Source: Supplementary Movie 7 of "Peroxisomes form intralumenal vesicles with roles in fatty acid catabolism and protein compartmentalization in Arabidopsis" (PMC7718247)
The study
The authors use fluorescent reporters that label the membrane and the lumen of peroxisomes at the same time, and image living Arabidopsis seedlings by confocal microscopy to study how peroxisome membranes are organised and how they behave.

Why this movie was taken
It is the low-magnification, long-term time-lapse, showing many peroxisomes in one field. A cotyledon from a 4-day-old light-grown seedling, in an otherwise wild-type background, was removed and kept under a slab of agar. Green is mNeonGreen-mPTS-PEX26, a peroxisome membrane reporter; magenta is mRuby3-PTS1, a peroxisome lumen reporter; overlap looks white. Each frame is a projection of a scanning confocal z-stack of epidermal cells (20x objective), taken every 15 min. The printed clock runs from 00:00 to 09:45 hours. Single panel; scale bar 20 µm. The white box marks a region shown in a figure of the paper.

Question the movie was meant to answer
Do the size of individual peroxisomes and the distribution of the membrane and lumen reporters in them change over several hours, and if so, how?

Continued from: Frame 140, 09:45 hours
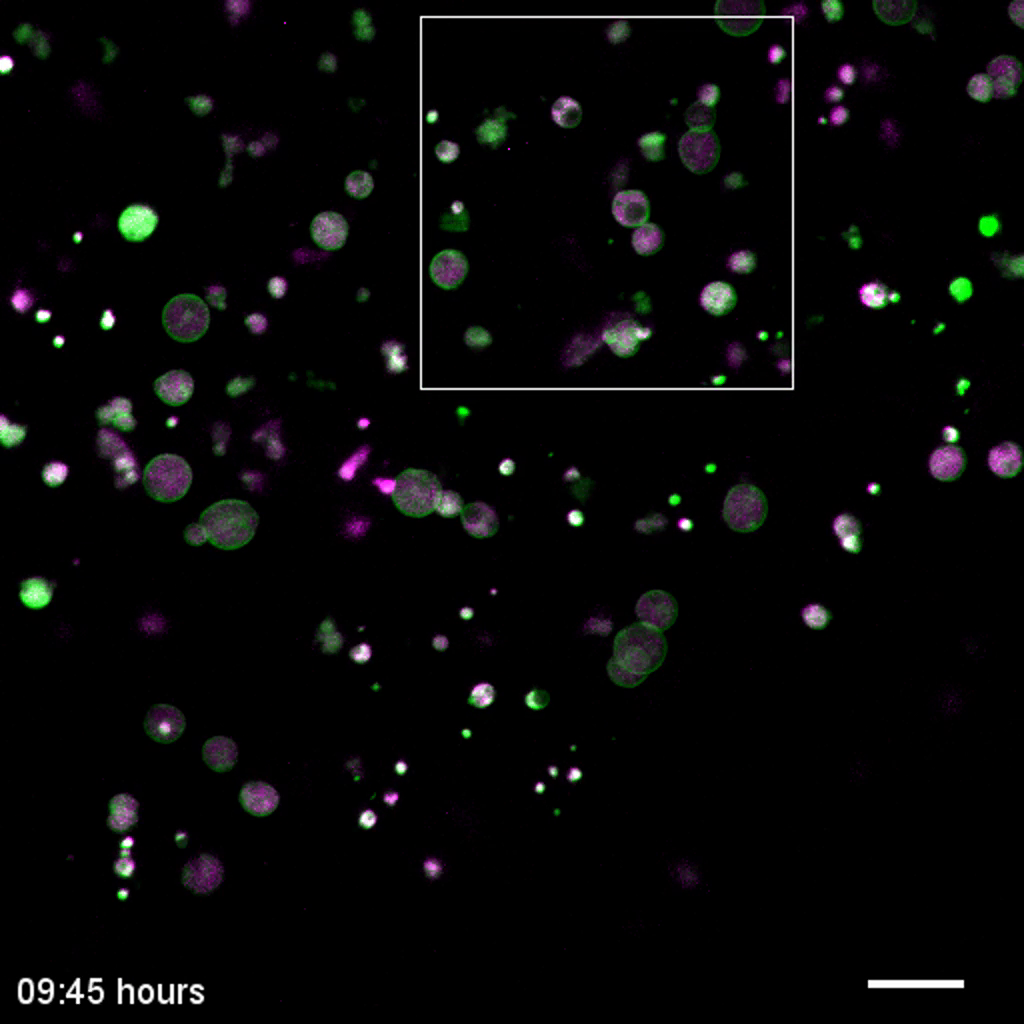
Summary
Cotyledon epidermal peroxisomes keep a boundary membrane around an enzyme-rich lumen, and here many are swollen to 8-16 µm. Their membrane reporter also marks patches and rings inside, probably mobile intralumenal vesicles, which rearrange between frames from 00:15 onward. One host in the boxed pair carries a lumen-poor, membrane-ringed compartment that can be followed from 00:15 to 09:45.

The swollen peroxisomes shrink throughout, at roughly 3-6% of their diameter per hour: about 5% by 01:15, 10% by 03:15, 20% by 06:15 and 33% by 09:45 (most between 26 and 43%). Spacing between distant peroxisomes barely changes, which argues against tissue contraction or a scale change, and dimming does not alter the measured outlines. From about 05:00, several also become slightly elongated or tapered.

Peroxisomes touch, part and find new partners, probably carried by cytoplasmic streaming, without demonstrable fusion. Shrinkage with falling demand for oil breakdown is plausible, but fatty-acid use was not measured.

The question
Yes, both change; the movie answers clearly for size and partly for reporter distribution. The same large peroxisomes get smaller at 00:00, 01:15, 03:15, 06:15 and 09:45: one in the box goes from about 12.5 to 9 µm, and the largest outside it from about 16 to 11 µm. The typical one loses about 70% of its volume and 55% of its surface if spherical. Compact bodies change little in typical size.

Inside, discrete rings and coarse patches are plain early on; by 06:15-09:45 most large peroxisomes have membrane reporter spread finely and evenly through their outline, its patchiness about halved, while a few retain one prominent lumen-poor compartment. This fits more numerous or more tightly packed inner membranes in a smaller volume, though they cannot be counted here. The lumen reporter stays inside, excluded from the large compartments. Projection, 15-minute sampling and bleaching prevent measuring protein loss. An excised cotyledon under agar, without a comparison, cannot establish why they shrink.

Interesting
1. Lumen-poor compartments hold their size while their hosts shrink. The one in the boxed pair stays about 4-5 µm wide as its host goes from 12 to 8 µm, and one in the lone boxed peroxisome stays about 3-3.5 µm as its host goes from 10 to 6 µm, so each comes to fill about half its host's width. They may be sealed off from whatever shrinks the host, or be replenished by vesicle fusion. I am fairly sure of the sizes, less of the cause. Fast single-plane stacks with a cytosolic marker would test enclosure and contents.

2. Shrinking spheres must lose roughly half their boundary area, yet no membrane visibly leaves. Membrane may go inward into vesicles, outward below resolution, or to degradation. The finer, more even inner membrane signal favours the inward route, and the late tapering suggests membrane removal lags behind volume loss in some. Shrinkage is secure, the route unproven. Super-resolution imaging, photoconverted membrane reporter, and ESCRT or autophagy mutants could separate these.

3. The boxed pair touches from 00:30 to 08:00, opens a gap of about half a micrometre at 08:15-08:30, and touches again without merging, and some membrane-rich bodies remain lumen-poor throughout. Peroxisomes may be tethered yet chemically separate, with unequal import or reporter expression between cells. I am fairly sure contents do not mix rapidly. Photobleaching or photoactivating one partner, with cell outlines marked, would test this.

